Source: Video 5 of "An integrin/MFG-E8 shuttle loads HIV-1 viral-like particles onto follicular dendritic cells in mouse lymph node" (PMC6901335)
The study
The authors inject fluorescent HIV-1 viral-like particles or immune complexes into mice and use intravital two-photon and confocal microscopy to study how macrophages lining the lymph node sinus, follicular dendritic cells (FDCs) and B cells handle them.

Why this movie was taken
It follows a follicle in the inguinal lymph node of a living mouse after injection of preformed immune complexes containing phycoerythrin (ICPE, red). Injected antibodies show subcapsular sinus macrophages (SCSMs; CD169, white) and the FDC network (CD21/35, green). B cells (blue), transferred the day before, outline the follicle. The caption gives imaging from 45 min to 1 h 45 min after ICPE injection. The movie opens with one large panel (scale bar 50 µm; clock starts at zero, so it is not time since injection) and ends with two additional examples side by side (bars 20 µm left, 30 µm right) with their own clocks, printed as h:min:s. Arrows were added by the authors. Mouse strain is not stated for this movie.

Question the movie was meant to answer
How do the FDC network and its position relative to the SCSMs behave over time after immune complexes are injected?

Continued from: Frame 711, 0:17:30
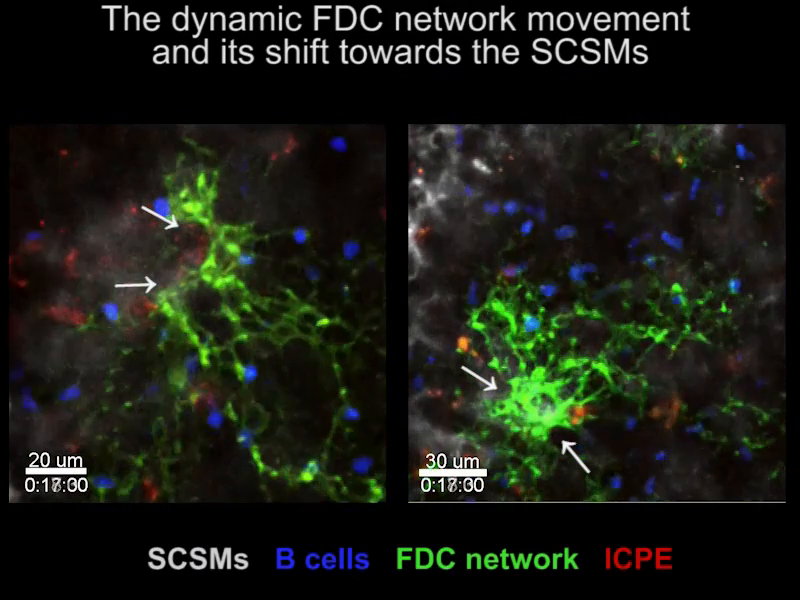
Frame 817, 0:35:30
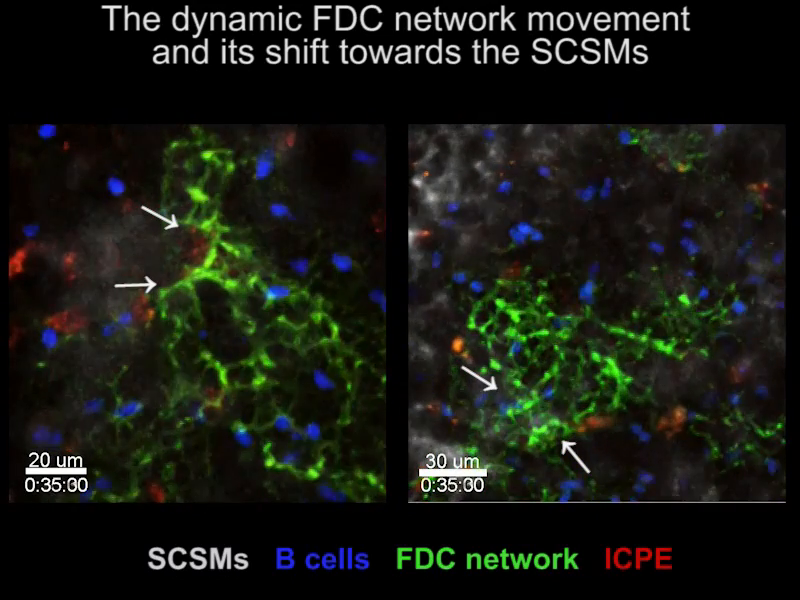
In the right example, the FDC network loses the dense star between the arrows, so its concentration there was transient. The star holds until about 20 minutes, opens around a dark, cell-sized centre by 23, then loosens from about 26 into broken mesh with B cells in its former area. FDC processes may be spreading again as cells push through. However, star, hollow and loose mesh would also appear in succession if the plane passed through an FDC body. The ICPE bodies favour some depth change: the one beyond the star, which had dimmed, about doubles in signal as the star loosens, and the patch next to the star flattens and elongates.

In the left example, FDC branches consolidate by 32-35 minutes into a stout fork ending at the lower arrow, while the tuft above loosens and finer mesh crosses the large lower pocket. The front shows little further advance, and the process that had reached the rim does not return. ICPE stays beside the node throughout, which fits a resident cell holding complexes there. Neither network becomes broadly coated.

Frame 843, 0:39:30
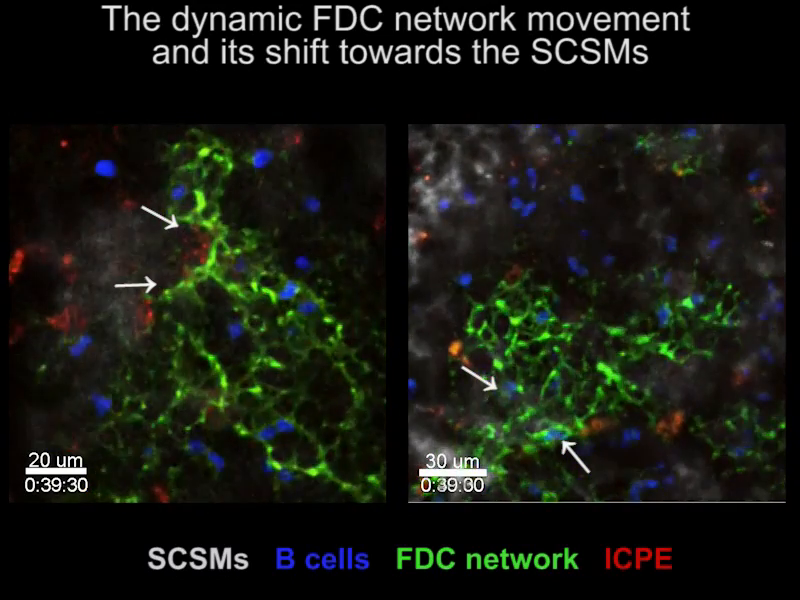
In the left example, the FDC network partly loosens behind its front instead of advancing. The fork at the lower arrow holds its position but thins from about 38 minutes, while processes along the rimward side of the pocket below it break into finer, beaded mesh. The diagonal strand on the other side persists. FDCs may be thinning these branches, but a slightly different plane would also make them look finer.

A B cell becomes clear inside that pocket from about 38 minutes and stays, which supports my guess that such spaces hold cells. Another lingers against the node from about 36:30 to 38 minutes, across a branch from the ICPE body, then slips along it and dims. It could touch antigen-bearing FDC membrane there, but no pickup is seen, and the ICPE body remains.

In the right example, the mesh between the arrows stays open and its bright clump by the lower arrow dims as B cells occupy both arrow tips. The ICPE bodies hold still, so the star does not re-form, and neither network gains broad coating.

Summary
In other work, SCSMs capture immune complexes from lymph, and B cells carry them to FDCs, which store them (PMC4358226). Here, FDCs formed a mesh behind the SCSM rim, and B cells moved through it throughout. In the first follicle (clock zero is about 45 minutes after injection), the mesh facing the rim shifted locally, mainly at 7-12 minutes. A strand and an ICPE patch moved roughly 15-20 µm rimward while deeper ICPE spots held. FDC signal then filled in near the rim until about 41 minutes, and inner tissue moved about 10 µm along the rim. From 47 to 60 minutes, a stout trunk appeared behind a front that no longer advanced. The enlarged panel is the same recording. In the left additional example, an FDC process reached ICPE-bearing cells at the rim, peaking near 8 minutes and fading by 12; a fork formed by 32-35 minutes. In the right one, a dense star formed by 6 minutes and loosened after 26. ICPE stayed patchy, overlapping FDC mesh only locally. No transfer between cells was seen.

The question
Partly answered. The FDC network changes shape over minutes, and part of it moves toward the SCSM side in one follicle, shown twice. The best evidence is the enlarged panel up to 18:00, where the strand tip closes from nearly 30 to about 10 µm from the third arrow while deep ICPE spots hold. ICPE bodies at the rim stay recognisable through the hour, which limits focal drift. But the CD169 pattern changes as well as fades within ten minutes, so some drift is likely alongside bleaching, and the final FDC-SCSM distance is unknown. In the authors' depth-sliced companion recording (Video 7), the FDC pattern passes largely into the next 15 µm slab within 40 minutes, so depth shifts can matter in this preparation. The additional examples show remodelling and one brief contact, without sustained advance. Without an uninjected control, the movie cannot show that immune complexes cause the shift.

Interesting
1. FDC branches appear to gather and loosen within tens of minutes, as in the star between the arrows (right example, 3-26 minutes). This could mean active contraction or pulling by B cells. Confidence is low, because a neighbouring ICPE body dims as the star peaks and brightens as it loosens, as a depth change would produce. Full-depth imaging of sparsely labelled FDCs, with B-cell motility selectively blocked, would separate these.

2. ICPE persists in nearly stationary bodies within the follicle, one a ring with a dark centre (enlarged panel, about 51-60 minutes). Resident phagocytes may hold complexes beside FDCs. Confidence is high for the retention, low for cell identity. Macrophage markers, a membrane dye and electron microscopy could identify them.

3. Some B cells linger on FDC branches or near ICPE while neighbours move. The clearest sits on the FDC process between two ICPE-bearing cells (left example, from about 4 minutes past 17). This may be adhesion or antigen sampling where FDC and antigen-bearing cells meet. Confidence is moderate for lingering, low for function. Tracking B cells in 3D, with and without integrin or complement-receptor blockade, and measuring ICPE on them, would test this.

